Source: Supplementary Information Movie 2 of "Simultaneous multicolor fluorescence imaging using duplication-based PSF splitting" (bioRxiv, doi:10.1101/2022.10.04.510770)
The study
The authors build the "Circulator", an add-on that splits each emitter's light into up to four displaced copies on one camera. The copy pattern depends on emission colour, so several dyes can be recorded at once. They test it in super-resolution imaging and single-particle tracking.

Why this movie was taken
It is raw camera data for SOFI, which analyses fluorescence fluctuations over many images. Antibody-labelled DNA-PAINT cells carry microtubules (ATTO643), vimentin (Abberior Star 488) and clathrin (Cy3B), with high concentrations of dye-bearing imager strands that bind transiently. The methods list human fibroblasts; the text names COS-7 for a related sample, so the cell type is uncertain. One greyscale panel holds all three dyes together; grey level is total fluorescence, not one structure. HILO illumination, 150X objective, 50 ms exposure; the analysed set had 2000 images. The interval between these 98 frames is not stated. Camera pixel 108.3 nm (about 55 µm field if not resampled). No clock or scale bar.

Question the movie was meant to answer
How is the combined fluorescence of the three dyes distributed over the cells, and how, if at all, does it vary from frame to frame?

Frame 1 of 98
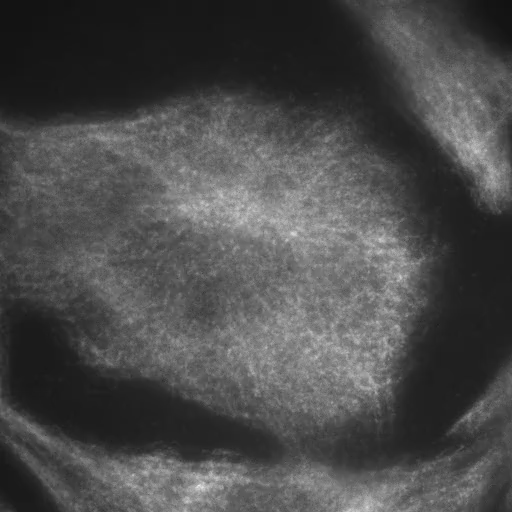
These are antibody-labelled, presumably fixed cells, so the skeleton should stay put while the dyes on it come and go. In living cells, microtubules are dynamic tracks for transport, vimentin forms a tough, longer-lived network that often cages the nucleus, and clathrin coats budding vesicles at the plasma membrane and Golgi. Here each target's antibodies carry DNA docking strands, which matching dye-bearing imager strands bind briefly before leaving. SOFI will use the resulting flicker, so the movie probes strand exchange rather than cell behaviour.

At this moment imagers densely occupy the targets: a broad, spread cell and parts of its neighbours glow continuously, with no sparse single-molecule blinks standing out, as expected at high imager concentration. The cell-free gaps stay dark, so most detected signal comes from cell-associated dye. Fluorescence forms a fine, felt-like mesh, strongest in a band across the cell's middle and toward one ragged margin. The band probably marks thick, filament-rich cytoplasm beside the nucleus, and the dimmer area next to it may be the nucleus, which all three targets largely avoid. Because the dyes share one grey level and each emitter is split into displaced copies, individual filaments or clathrin pits cannot be assigned.

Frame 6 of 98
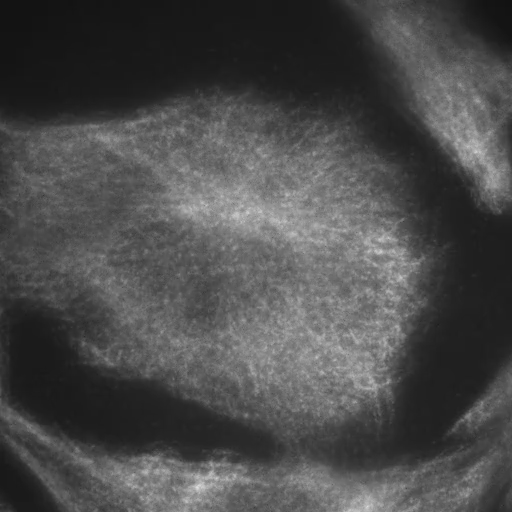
The imager strands are turning over on a scaffold that holds still. The cell margins, the mid-cell band and the dim, possibly nuclear area all keep their places and overall brightness, which fits fixed cells whose docking sites stay heavily occupied. As strands leave or their dyes bleach, fresh ones from solution probably replace them; in other cells imaged this way, such exchange kept the signal nearly constant [PMC7986781].

Locally the balance does shift. A compact bright spot at the lower edge of the mid-cell band loses about a third of its contrast over these frames, yet is still traceable at frame 6. Some of its bound dyes probably came off or bleached; because the cytoskeleton around it does not move, transport of a vesicle is unlikely. A short, shallow arc inside the ragged margin, already visible at frame 1, stands out slightly more by the end, perhaps from new binding where the cell is thin. Neither change can be assigned to microtubules, vimentin or clathrin.

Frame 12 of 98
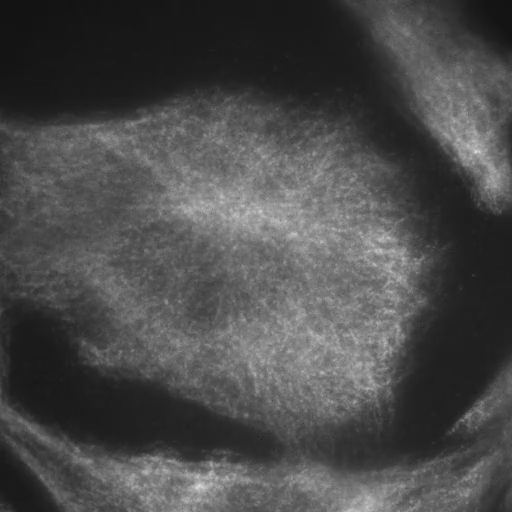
Imager exchange refills one site while the labelled scaffold stays put: margins, mid-cell band and dim area keep their places and brightness, with no progressive fading. The compact spot at the band's lower edge is weakest around frame 8, then regains most of its contrast at the same place by frame 12. Loss and recovery at one position fit strands leaving and new ones binding at a site with several docking strands, rather than a single dye.

Elsewhere the fine grain of the mesh varies with no lasting direction. The variation repeats about 1.4 and 2 µm away, in three directions, as expected if the Circulator copies light from three differently coloured dyes. Much of the flicker is therefore emitted by dyes, although camera noise and compression contribute.

The dim, possibly nuclear area still carries faint specks and short strands, probably in thin cytoplasm or membrane beneath or above a nucleus, with some out-of-focus haze. Two faint points in the gap beside the ragged margin brighten around frame 10, perhaps imagers binding to antibody stuck on the glass.

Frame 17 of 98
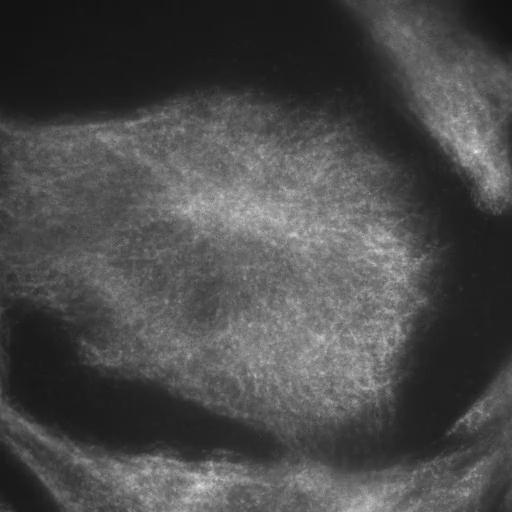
The scaffold and its overall dye load have not visibly changed: margins, mid-cell band and dim area keep their places and brightness, so strand binding still seems to offset loss. The compact spot at the lower edge of the band regains nearly the contrast it had at the start, and another near the tip of the neighbouring cell grows clearer. Such fixed spots probably mark places rich in docking sites, where strands can exchange without the spot going dark, although long-lived binding or a trapped antibody clump would look the same.

Where few dyes overlap, the signal is less steady. One of the faint points in the gap beside the ragged margin drops back by frame 13 to the weak level it had before, while the other stays close to its raised level. Both remain detectable, so imagers may be rebinding to antibody stuck on the glass. A thin curved strand at that margin is also weaker than at the start. A drop in bound dye is likelier there than filament disassembly in a presumably fixed cell, but compression could also blur it.

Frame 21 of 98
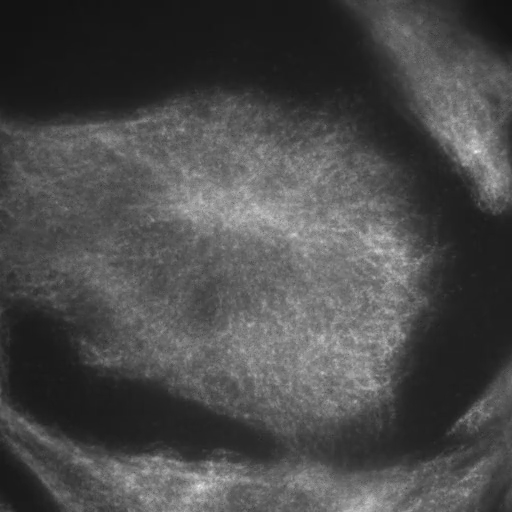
Imager exchange continues on a scaffold that has not visibly moved. The margins, the mid-cell band and the dim, possibly nuclear area keep their places, and the cell's overall brightness shows no steady decline, so fresh strands still appear to make up for those that leave or bleach. The mesh's fine grain varies between neighbouring frames without lasting direction, as expected when many overlapping dyes turn over independently, though camera noise and compression contribute.

The compact spot at the band's lower edge and the one near the neighbouring cell's tip both persist. That fits stable, docking-rich sites but does not exclude trapped antibody clumps. In the gap beside the ragged margin, the brighter of the two faint points loses about a quarter of its contrast, and both remain detectable. Imagers that briefly stick, or that rebind to antibody on the glass, would fit; their signal is too close to background to decide.

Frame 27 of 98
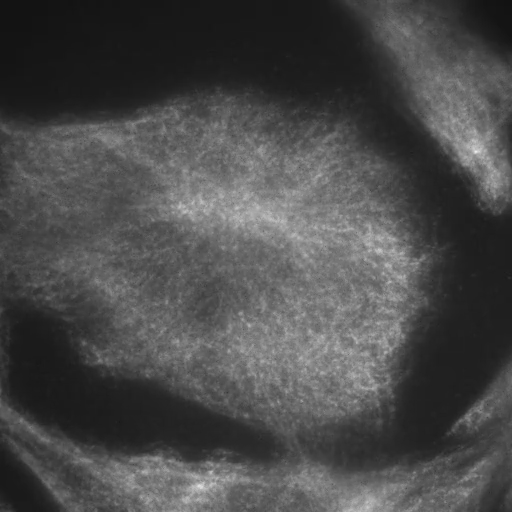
Imagers at one site have partly come off or bleached, while the scaffold and the cell's overall dye load hold steady. The compact spot at the lower edge of the mid-cell band loses about a third of its contrast between frames 21 and 22, then dims more slowly, and a weaker spot is still there at frame 27. A partial drop followed by slow decline fits a site with several bound dyes, some of which left without being replaced. A docking-rich site or antibody clump therefore remains possible. The drop should not be read as one dye leaving, because the video's compression renews detail every fourth frame, including at frame 21, and could sharpen the step.

The spot near the neighbouring cell's tip persists, so the docking-rich or clump explanation still fits there too. Elsewhere, margins and band stay put. A small point beside the dim area is clearer by frame 27, possibly new binding, but it barely exceeds the mesh's usual flicker.

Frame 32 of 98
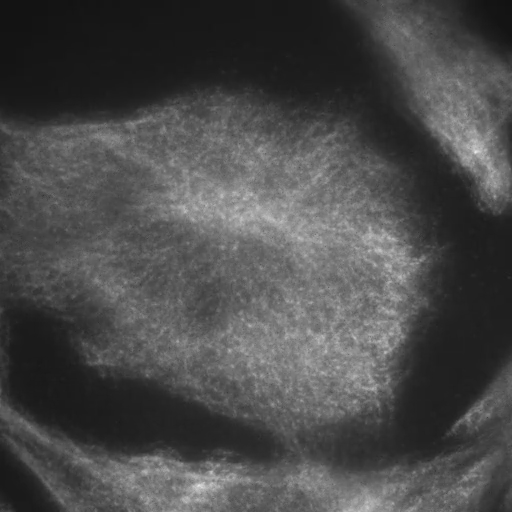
Imager exchange continues on a scaffold that has not visibly moved. The margins, the mid-cell band and the dim, possibly nuclear area keep their places, and overall brightness shows no clear decline, so binding of fresh strands still appears to offset unbinding and bleaching.

The small point beside the dim area that stood out at frame 27 weakens over this interval and by frame 32 barely differs from the surrounding mesh. If it was new binding, the bound dyes probably left or bleached, so it was not a lasting gain of label. A few specks between the dim area and the band are somewhat clearer from frame 30, perhaps dyes binding elsewhere, but they are close to the mesh's usual flicker.

The spot near the neighbouring cell's tip persists, which still fits either a docking-rich site or a trapped antibody clump.

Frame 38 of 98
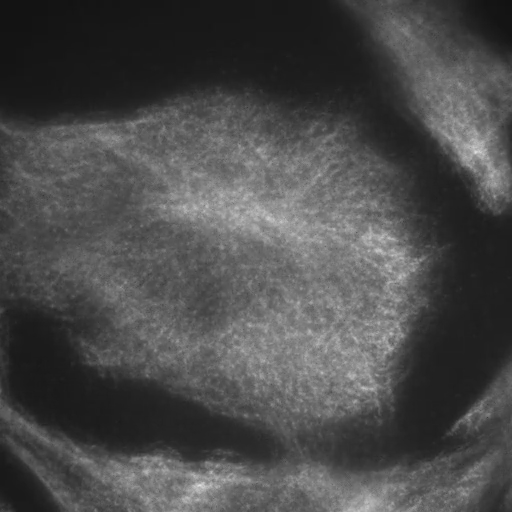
Strand exchange continues to rework the fine detail while the labelled scaffold stays put. The margins, mid-cell band and dim, possibly nuclear area keep their places and overall brightness, with no clear decline, so fresh imagers still appear to balance unbinding and bleaching.

The specks between the dim area and the band, which were clearer from frame 30, are less distinct by frame 38. Like the earlier point nearby, they look like passing differences in bound dye rather than lasting label, though they remain close to the mesh's usual flicker. Short curved strands at the lower ragged margin stand out slightly more at the end, probably because bound dye happens to trace them better where the cell is thin; compression could contribute.

The spot near the neighbouring cell's tip is also less distinct at frame 38, though its surroundings remain bright. Fluctuating strand occupancy could explain this, so the dimming does not by itself exclude a docking-rich site or antibody clump.

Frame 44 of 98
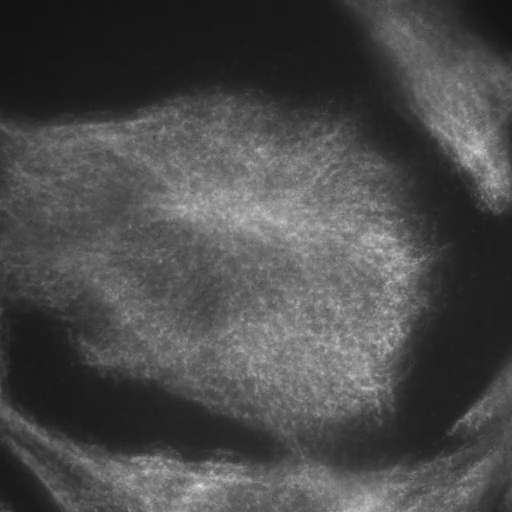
Imager exchange continues on a scaffold that has not visibly moved: margins, mid-cell band and dim, possibly nuclear area keep their places. Overall brightness shows no clear decline, so binding of fresh strands still appears to offset unbinding and bleaching.

One short strand just inside the lower ragged margin, the base of the arc there, behaves differently from the passing specks. It stays in the same place and keeps its raised contrast throughout the interval. That persistence makes compression or a single chance arrangement of dyes a weaker explanation. More likely, a short stretch of filament with many docking sites keeps being reoccupied in this thin part of the cell. Its elongated shape suggests microtubule or vimentin rather than a clathrin pit, but neighbouring emitters and their displaced copies could also line up this way.

Above the band, a straight strand running obliquely toward the upper margin is also traceable along one line, which again fits a filament that keeps being relabelled. Elsewhere, the mesh's grain varies without lasting direction.

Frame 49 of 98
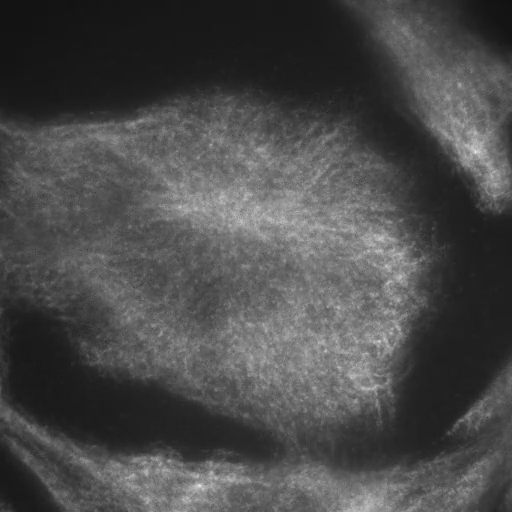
Imager exchange keeps redrawing detail where the cell is thin, on a scaffold that stays in place and shows no clear overall dimming. The short strand inside the lower ragged margin persists through the whole interval and is brightest around frame 46. By frame 49 its flanks are better filled, so it reads again as part of a longer, shallow arc, with a fine strand below it running toward the edge. Dyes have probably come to occupy more docking sites along filaments that were already there; growth or bending is unlikely in presumably fixed cells. The arc supports a filament over a chance cluster. A fainter, parallel strand just outside it brightens and dims with it and is probably its displaced copy.

A thin strand projecting from the right margin into the gap remains; only its outer end is fainter and broken by frame 49, where compression could be responsible. Compact points near the lower margin brighten around frame 46 and stay in place, which fits longer-lasting binding, but their target is unknown. The spot near the neighbouring cell's tip brightens again.

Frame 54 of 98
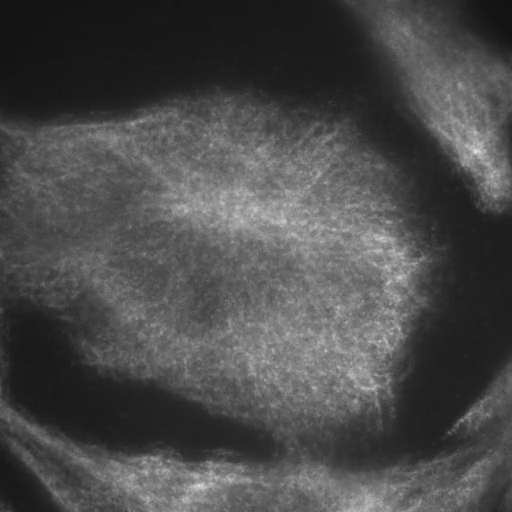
Imager exchange keeps shifting bound dye along a scaffold that holds its place. The margins, mid-cell band and dim, possibly nuclear area stay put with no clear overall dimming, so binding still appears to offset loss.

The arc inside the lower ragged margin is nearly continuous, with its flanks best filled around frames 51 and 52, and by frame 54 it has eased only slightly. The fine strand running from it toward the edge loses some contrast from frame 53. Dyes there probably left or bleached slightly faster than others replaced them; filament disassembly is unlikely in presumably fixed cells. A compact point near the lower margin also fades, after staying in place since about frame 46, which fits dyes that stayed bound for a while and then left or bleached.

Above the band, the straight oblique strand can be traced throughout and is slightly crisper at the end. Its persistence fits a filament, probably microtubule or vimentin, that keeps being reoccupied, though it lies close to one of the copy directions, so displaced copies may lengthen it.

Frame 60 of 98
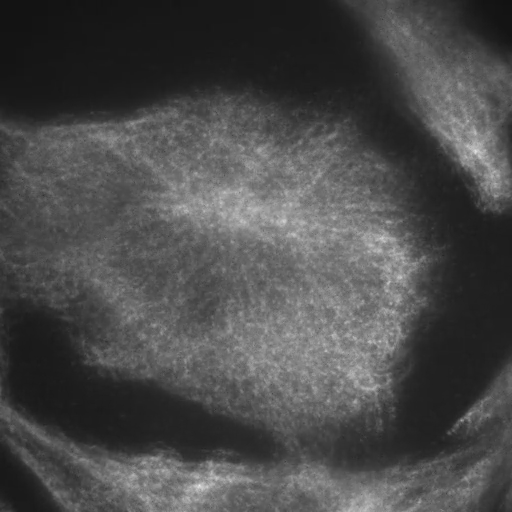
Imager strands keep exchanging on a scaffold that holds its place. The margins, mid-cell band and dim, possibly nuclear area stay put with no clear overall dimming, so binding still appears to offset loss.

The oblique strand above the band remains traceable along the same line but is less crisp by frame 60. Its lasting path with changing contrast fits a filament whose docking sites empty and refill, rather than one that moves or disassembles. Inside the lower ragged margin, the arc holds its contrast, while the fine strands below it become fainter and more broken, probably because fewer dyes trace them.

The compact spot at the band's lower edge brightens again, peaks around frame 57 and eases slightly by frame 60. It lies where the spot that dimmed after frame 21 lay, so refilling of a site rich in docking strands, or of a trapped antibody clump, now fits better than one long-lived dye. The spot near the neighbouring cell's tip softens by frame 60, which also favours fluctuating occupancy at a lasting site.

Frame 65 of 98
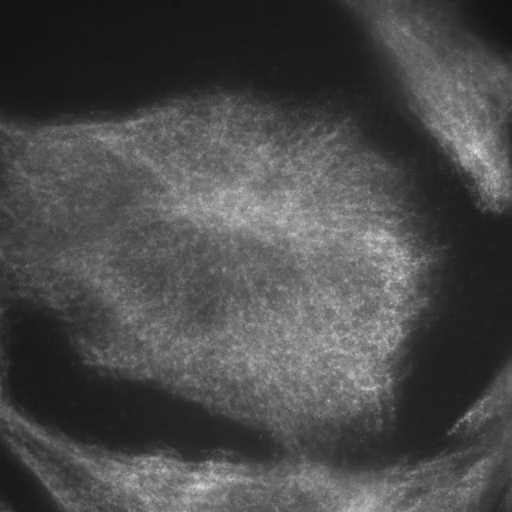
Bound imagers keep redistributing along a scaffold that has not visibly moved. The margins, mid-cell band and dim, possibly nuclear area stay put, and cell-wide brightness shows no clear decline, so binding still appears to offset loss.

Inside the lower ragged margin, the arc's base brightens while its flank fades, so it reads as a shorter, flatter strand at the same site by frame 65. Dyes have probably refilled one stretch of an existing filament while others left its flanks; in presumably fixed cells, this is likelier than a filament straightening, though overlapping displaced copies could also alter the shape.

The oblique strand above the band, by contrast, blends into the mesh from about frame 62, probably because fewer dyes now trace it. The compact spot at the band's lower edge holds its contrast through frame 65, which fits a site where leaving and arriving strands are in rough balance.

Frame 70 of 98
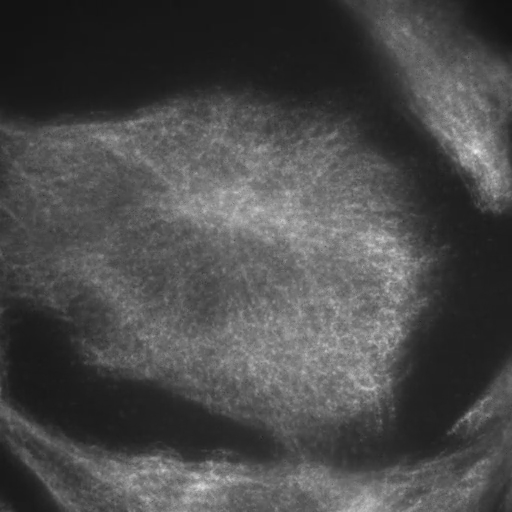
Bound imagers keep redrawing the same filament paths on a scaffold that has not visibly moved. The margins, mid-cell band and dim, possibly nuclear area keep their places. Brightness slips by about 1% over the main cell, too little to show whether loss now outpaces binding.

Inside the lower ragged margin, the short, flat strand of frame 65 stays bright at the same site and, as its flank refills, again reads as a shallow arc, with only slight dimming at frame 70. This return of the curve supports the view that dyes emptied and refilled parts of one fixed filament, rather than the filament straightening.

The compact spot at the band's lower edge loses over a third of its contrast between frames 65 and 69, as dyes there probably leave or bleach at different times. The fine strands below the arc look beaded near the edge, probably because few dyes occupy each one, although displaced copies of single emitters could also make rows of dots. The spot near the neighbouring cell's tip is compact and brighter again, which fits renewed occupancy at a lasting site.

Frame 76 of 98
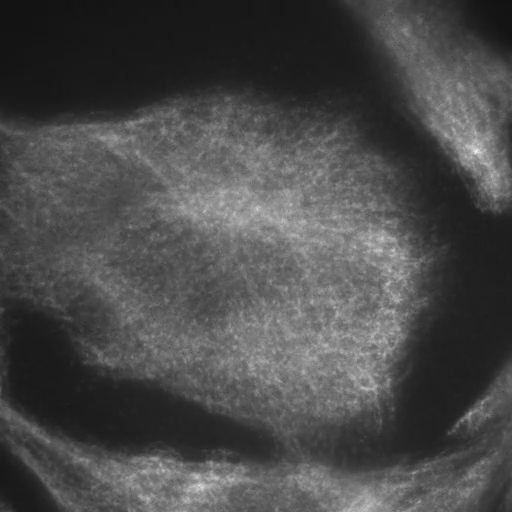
Imager exchange continues on a scaffold that has not visibly moved. The margins, mid-cell band and dim, possibly nuclear area keep their places without clear overall dimming, so binding still appears to offset loss.

Within the mid-cell band, a compact point becomes clearer around frame 73, stands out most at frames 74 and 75, and is still detectable but weaker at frame 76. Because it stays in place, a few dyes probably bound close together and then began to leave or bleach. A clathrin structure could look like this, but so could a crossing of filaments, and the combined signal cannot separate them.

Inside the lower ragged margin, the arc remains at its site throughout while its base and flanks vary in contrast, as expected for changing occupancy along one fixed filament. The spot near the neighbouring cell's tip also persists, which fits a lasting docking-rich site or a trapped antibody clump.

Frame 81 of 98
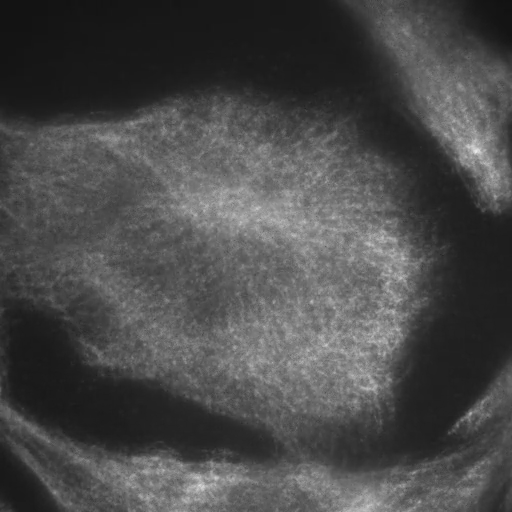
Imager strands keep exchanging on a scaffold that has not visibly moved, and this interval brings only small local changes. The margins, mid-cell band and dim, possibly nuclear area keep their places without clear overall dimming, so binding still appears to offset loss.

The point in the band that stood out at frames 74 and 75 is fainter still and by frame 81 barely rises above the mesh, which fits a few dyes that bound close together and then left or bleached. By contrast, a compact point at the edge of the dim area stays in place throughout. It could be a clathrin structure or filament crossing that is repeatedly relabelled, or simply dye that stays bound. Inside the lower ragged margin, the arc's base remains traceable while its upper flank is less distinct at the end, again fitting uneven occupancy along a fixed filament. The spot near the neighbouring cell's tip persists.

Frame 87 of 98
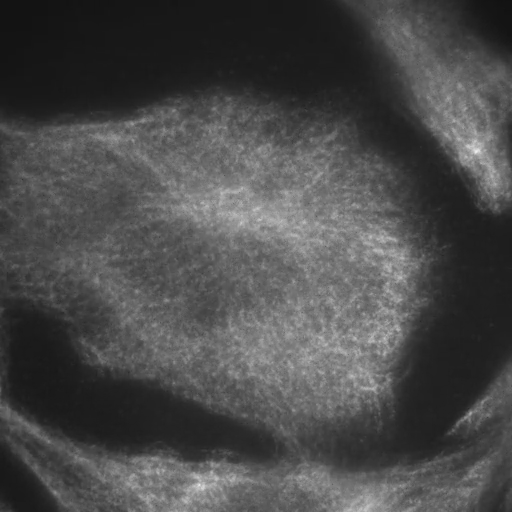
Imager exchange has drawn out one filament-like path, begun to refill another and emptied a third site, on a scaffold that has not visibly moved. Within the brightest part of the mid-cell band, a short angled strand begins to emerge around frame 82, is clear by frame 84 and keeps its place and shape through frame 87. Such persistence is more than the mesh's usual flicker, so dyes have probably filled neighbouring docking sites along a bent filament or a crossing of two, although overlapping displaced copies could also make the angle.

Above the band, the oblique strand that blended into the mesh after frame 62 becomes traceable again along its old line from about frame 82. Its return supports a fixed filament whose docking sites empty and refill, rather than one that disassembled.

The compact point at the edge of the dim area is still clear at frame 82, weakens at 83 and is nearly lost by 84 without returning. Dye that stayed bound for a while and then left or bleached now explains it better than steady relabelling. Overall brightness shows no clear decline, so binding still appears to offset loss.

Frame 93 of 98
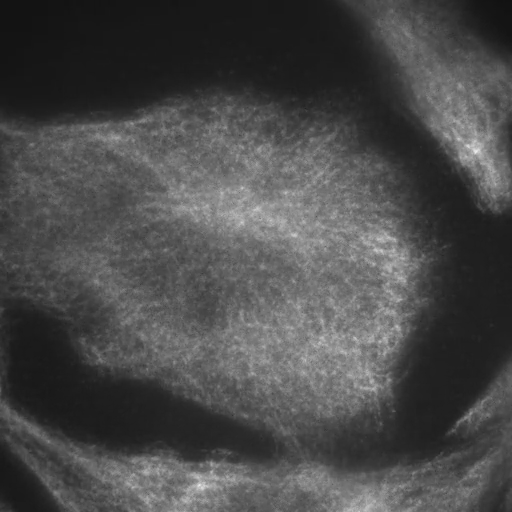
Imager exchange is refilling some sites and thinning others on a scaffold that has not visibly moved. The oblique strand above the mid-cell band stays traceable along its old line through frame 93, so the filament it marks keeps a fairly steady load of dye.

The angled strand in the band keeps its place through about frame 92 and is less distinct at 93, probably because some of its dyes left or bleached. At the band's lower edge, the compact spot that dimmed after frame 65 brightens again from about frame 90 and stays put through 93. Repeated filling of this one place fits a lasting site rich in docking strands, such as a filament crossing or clathrin cluster, or a trapped antibody clump. A few short strands bordering the dim, possibly nuclear area also become clearer, which fits new binding at existing sites, but their targets are unknown. Inside the lower ragged margin, the arc's base is less continuous at the end. Overall brightness shows no clear decline, so binding still appears to offset loss.

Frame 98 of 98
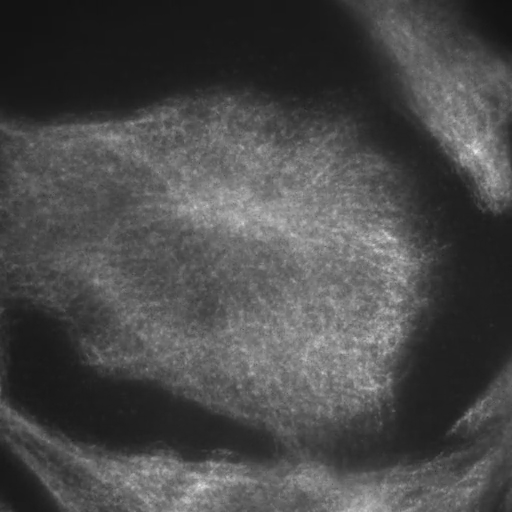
Imagers are leaving or bleaching at several recently filled sites, while the labelled scaffold stays put to the last frame. Of the short strands bordering the dim, possibly nuclear area, one fades into the mesh by frame 98, while another keeps most of its contrast. The compact spot at the band's lower edge stays put but loses over a third of its contrast after frame 93. Such fading in place fits dyes leaving at different times, not filaments disassembling or vesicles moving. The oblique strand above the band, the arc inside the lower ragged margin and the spot near the neighbouring cell's tip remain, so these sites still carry dye.

Across the movie, the cell-wide signal stays in the same places and falls by only about 2%, or about 5% in the mid-cell band, while local detail repeatedly appears and fades. Dense imager exchange on fixed targets probably explains both. Over each interval the changes recur at the three copy displacements, so they contain dye light, but at any one crowded site the combined signal does not show by eye which dye, or target, changed.

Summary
Imager strands bind docking strands on antibodies, emit light, then leave or bleach. In living cells, microtubules guide transport, vimentin supports the cytoplasm and clathrin coats budding vesicles. These cells are presumably fixed, and their labelled scaffold does not move measurably: any drift is below about 5 nm if the camera pixel applies.

From frame 1 to frame 98 the margins, mid-cell band and dim, possibly nuclear area keep their places. Brightness falls only about 2% over the main cell and 5% in the band, so fresh binding probably replaces most of what is lost, as in other SOFI work with exchangeable strands [PMC7986781].

Local occupancy changes throughout. One compact spot at the band's lower edge dims by frame 8, recovers by 17, drops after 21, and brightens again around 57 and 91–95. An arc inside the lower ragged margin is present from frame 1; its base brightens to a peak near frame 46, with smaller rises near 65 and 89, and persists at 98. An oblique strand above the band is traceable at about 28–60, blends into the mesh from about 62 and returns along the same line from 82. Such returns favour refilling of fixed filaments over growth or disassembly.

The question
The movie answers this largely. Combined fluorescence forms a dense, cell-wide mesh, strongest in the mid-cell band, toward the ragged margin and in parts of neighbouring cells; it is weaker over the possible nucleus and near background in the gaps. Frames 1, 27, 49, 76 and 98 show this distribution holding.

Frame-to-frame variation is local and small, a few percent of the signal: strands and points brighten or fade in place, most readably at frames 1–22, 44–60 and 82–98. The fluctuations repeat at three displacements, about 1.4–2 µm away if the pixel size applies. No such repeat occurs at control displacements. Much of the variation is therefore dye light copied by the Circulator, not camera noise or compression, although compression smooths it and can sharpen single steps.

The three displacements probably belong to the three dyes. Their balance differs by region: one dominates at the ragged margin and in the neighbouring cells, another is strongest over the dim area. The raw movie thus carries colour information, but it does not say which displacement is which dye, and single sites are too crowded to assign. Without a known interval it gives no binding rates.

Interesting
The spot near the neighbouring cell's tip stays at one place throughout, and its contrast rises by roughly two-thirds, with a dip around frame 42. The spot at the band's lower edge also refills repeatedly. Either may be docking-rich, such as a filament crossing or clathrin cluster, or an antibody clump. I am confident they recur but unsure of their identity. Colour-resolved imaging, with a secondary-antibody-only control, would test this.

The bright band lies along one side of the dim area. It could be a vimentin-rich perinuclear zone, a microtubule-organising region or simply thicker cytoplasm. The asymmetry is clear; its cause is uncertain. DNA and centrosome stains, a volume marker and separate target channels in z-stacks would distinguish these.

Displaced copies may shape apparent filaments. A fainter strand beside the arc brightens and dims with it and is probably its copy, and the oblique strand lies close to a copy direction, so its length may be exaggerated. Weak signal bridging the main cell and its lower neighbour could likewise be thin protrusions, out-of-focus light or copies. Imaging the same cell without the Circulator, with membrane and junction labels, would test both.

